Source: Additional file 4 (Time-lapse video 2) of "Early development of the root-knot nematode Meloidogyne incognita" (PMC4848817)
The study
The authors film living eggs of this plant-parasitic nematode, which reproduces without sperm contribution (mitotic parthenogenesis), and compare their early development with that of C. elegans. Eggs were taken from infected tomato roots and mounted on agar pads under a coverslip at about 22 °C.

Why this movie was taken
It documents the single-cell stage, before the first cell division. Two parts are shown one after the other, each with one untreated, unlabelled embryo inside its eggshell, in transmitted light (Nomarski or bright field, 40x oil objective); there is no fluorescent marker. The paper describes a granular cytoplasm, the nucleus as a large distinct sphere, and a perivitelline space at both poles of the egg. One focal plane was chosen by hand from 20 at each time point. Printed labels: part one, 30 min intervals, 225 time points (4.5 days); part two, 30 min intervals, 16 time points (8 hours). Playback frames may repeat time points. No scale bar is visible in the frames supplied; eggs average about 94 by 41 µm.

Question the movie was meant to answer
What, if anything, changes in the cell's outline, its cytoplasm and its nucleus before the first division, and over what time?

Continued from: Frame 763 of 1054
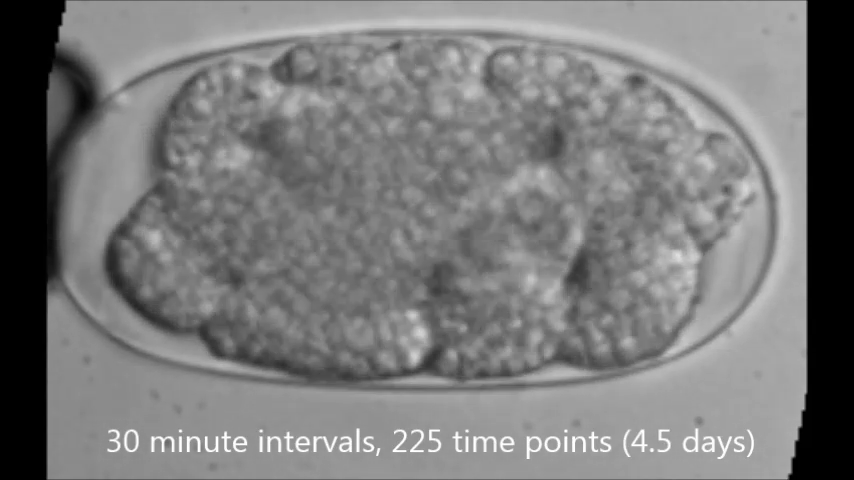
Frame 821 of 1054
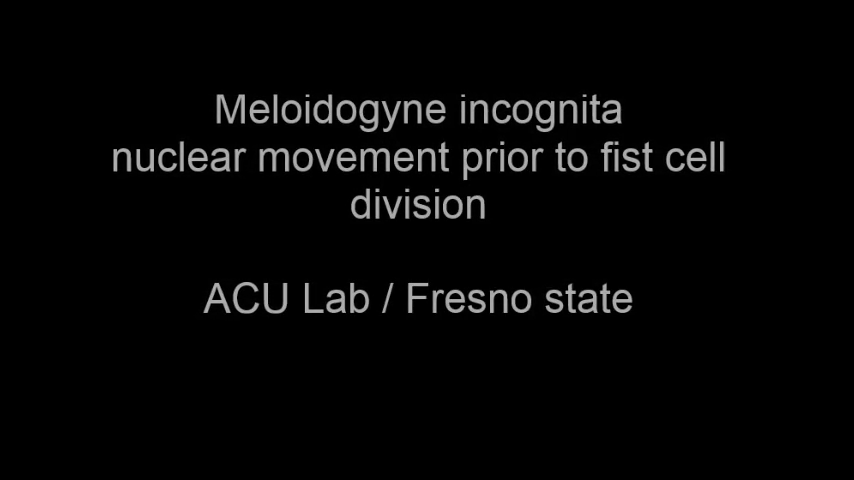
The first embryo's record ends with it strongly lobed and still without a confirmed division, so its fate stays open. By then about 67 hours, nearly three days, have passed since the first notch, after a quiet phase of about 45 hours. No embryo is in view now, and this gap is not biological time.

The second part turns to the nucleus, which could not be traced reliably in the first embryo; its title states that the nucleus moves before first division. In C. elegans, dynein and microtubules, organised by sperm-derived centrosomes, bring the pronuclei together and centre them. Here, without a sperm contribution, the egg probably uses maternally organised microtubules, cortical flow or both; maternal centrioles organise the embryonic spindle poles in two other parthenogenetic nematodes [PMC11258339]. A nucleus moving against stationary granules would favour direct pulling or pushing; moving along with them would favour bulk flow.

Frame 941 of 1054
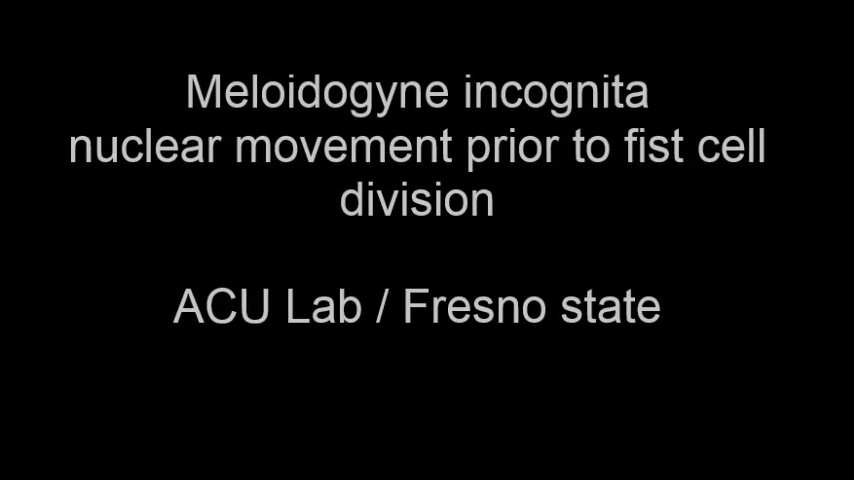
No embryo is in view during this interval; only the title of the second part is shown, so it provides no new evidence about the cell or its nucleus, and no biological time can be counted.

The sampling limits what the coming record can reveal about the nucleus. At 30 min per time point, 16 time points span about eight hours. In C. elegans, pronuclei migrate and centre within minutes, so a movement that fast would appear here as a single jump, with its path and speed lost. A displacement spread over several time points would instead mean a slow or repeatedly redirected process, such as weak microtubule pulling or gradual cytoplasmic flow. Nothing yet says whether this is a different embryo or an earlier or later record of the same one, so its nuclear behaviour may not settle whether the first embryo's lobing was normal or a sign of failure.

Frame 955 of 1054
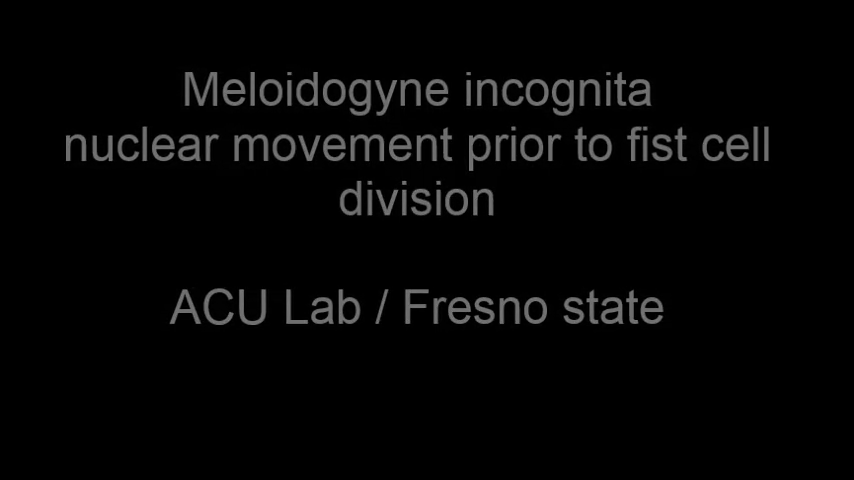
No embryo is in view yet; the title of the second part is only fading out, so the cell and its nucleus provide no new evidence and no biological time passes.

At most 99 frames remain for 16 time points, so each can be held for at most about six frames. A nucleus that looks still across a few frames may therefore not have been sampled again, and a sudden jump would represent up to half an hour of movement.

Because the focal plane is chosen by hand, the nucleus could also seem to move or vanish by travelling in depth. Real displacement along the egg would be best supported if a sharp-edged nucleus changes position relative to both the shell and the cell's ends. Nuclear envelope breakdown would need more than loss of that edge, such as a spindle-shaped clear zone followed by a furrow.

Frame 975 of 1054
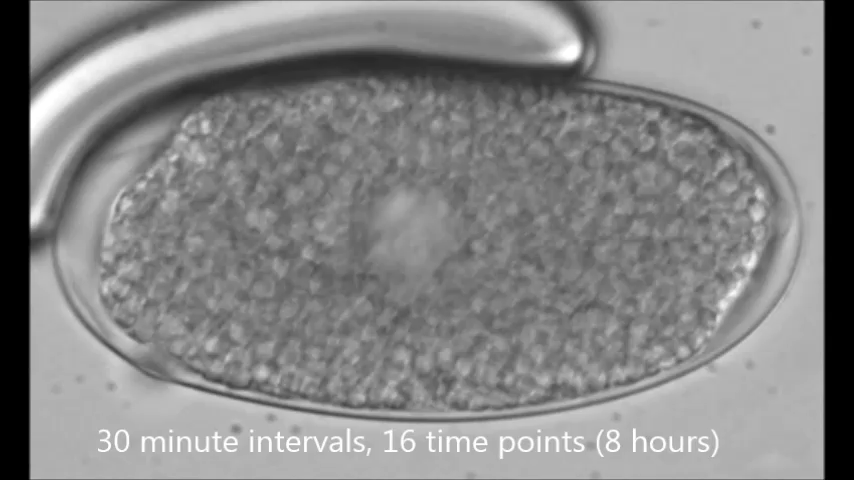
The embryo in the second part is in the quiet single-cell state, with a smooth cortex, no furrow and perivitelline space at both poles, wider at the meniscus end. Its nucleus is probably the pale, rounded patch near mid-cell, from which the yolk or lipid granules are excluded. This patch is clearer than any in the first part, and about 10 µm across if the egg is of average length. Its soft edge suggests that it lies partly outside the focal plane or beneath granules, so an intact nuclear envelope cannot be confirmed.

The patch sits almost centrally, only slightly toward the meniscus end, and no spindle is visible. This gives a starting position; a single view shows no movement, and its central place cannot tell whether microtubules hold it there or the dense granules merely hinder its drift.

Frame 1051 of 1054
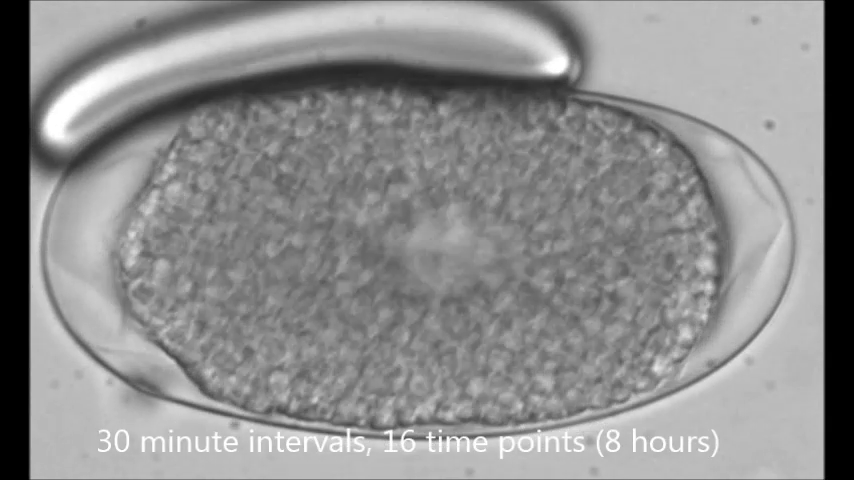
The nucleus makes a round trip through the cell before any division. It first moves toward the upper flank, then along it away from the meniscus end at roughly 15–25 µm per hour, showing as a crisp, granule-free sphere about 13 µm across. It pauses there for one half-hour step, then sweeps about 15 µm down the far cortex in the next. It returns more slowly, about 7 µm per hour, passes slightly beyond mid-cell and recentres. The trip takes six to seven hours.

From the far cortex onward the sphere is never seen again: the pale zone is irregular and dotted with granules, stretches to about 20 µm along the long axis, then becomes compact. The nuclear envelope may have broken down, or the nucleus may lie deeper. A maturation division at the cortex is a guess, since no polar body is visible; a spindle on return cannot be excluded, but no furrow appears.

Along the far cortex a pale band trails behind a rounded front, probably a wake of displaced granules. Granules in the meniscus half barely shift in that step and during much of the return, which argues against cell-wide streaming and favours motors, perhaps on maternal microtubules; flow near the nucleus remains possible.

The cell also shortens by about 8%, mainly on the outward trip, with little change in width, widening both perivitelline spaces. Fluid loss could explain this, and the coincidence does not show that one drives the other.

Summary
The *Meloidogyne* egg stays a single, granule-packed cell with no confirmed division, yet its outline, cytoplasm and nucleus all change. Part one, titled pseudocleavage by its authors, is smooth and quiet for about 45 hours. The cell draws in from the shell ends, measuring roughly 8% shorter by frame 253, and its granules, moving at first, fall almost still over about 12 hours (by about frame 161). Around frame 361 the cortex constricts within an hour, then slowly releases. From about frame 475 furrows form, pinch off granular lobes and mostly reopen until the record ends before frame 821, about 67 hours after the first notch. Uneven actomyosin tension probably drives this, as in *C. elegans* pseudocleavage, but here it lasts far longer.

In part two, about eight hours, the nucleus travels from mid-cell to the far cortex and back while the outline stays unlobed. Maternal microtubules and motors are likely movers, but none is visible.

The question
The movie answers much of it. The outline is smooth and slowly shortening (frames 91–253), notched from about 361, and repeatedly lobed (499–763) over more than two days. The cytoplasm changes in motion rather than make-up: its granules rearrange between half-hour points at the start of part one and in part two, hardly shift through most of the quiet phase, and are pushed between lobes later; no lasting segregation is evident. The nucleus is convincing only in part two (975–1051), where it makes a round trip in about six to seven hours and loses its crisp, spherical outline at the far cortex. In part one its state cannot be read, and several candidate patches were probably focus or fold effects. Because neither part shows the first division, and the parts cannot be aligned in time, the movie does not show whether lobing or nuclear travel comes first, or whether either is required. Another embryo filmed in the same study starts lobed, becomes two smooth cells within about two hours and later forms a worm, so lobing can adjoin a successful division. Whether lobing as long as this one's ends well remains open.

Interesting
1. The nucleus leaves the centre, reaches the cortex and returns without its sharp edge. It may collect a polarity or spindle-positioning cue, or undergo a maturation division there. In other parthenogenetic nematodes maternal centrioles probably organise spindle poles and polarity [PMC11258339]. I am confident of the movement, unsure of its purpose. Faster imaging with a DNA dye, followed by microtubule or dynein inhibition, would test it; tracking which end becomes anterior would test the polarity idea.

2. Successive constrictions appear at different sites and reopen, even one spanning nearly the full width. The cortex may be excitable and not yet under spindle control. In *C. elegans* oocytes, cortical microtubules limit how deeply the surface folds inward [PMC10569601], so a loss of such stiffness is one possible cause. I am fairly sure of reversibility, less sure this embryo is healthy. Following many embryos to hatching, with membrane and actin labels and myosin inhibition, would separate these.

3. The cytoplasm nearly freezes for over a day before the cortex suddenly contracts: over eight and a half hours most granules shift by only a few tenths of a micrometre. I am confident of the stillness, since it holds in sharp and soft planes alike, but not of its cause. A gel-like cytoplasm, idle motors or low oxygen under the coverslip could each explain it; injected tracer beads and controlled oxygen would distinguish them.

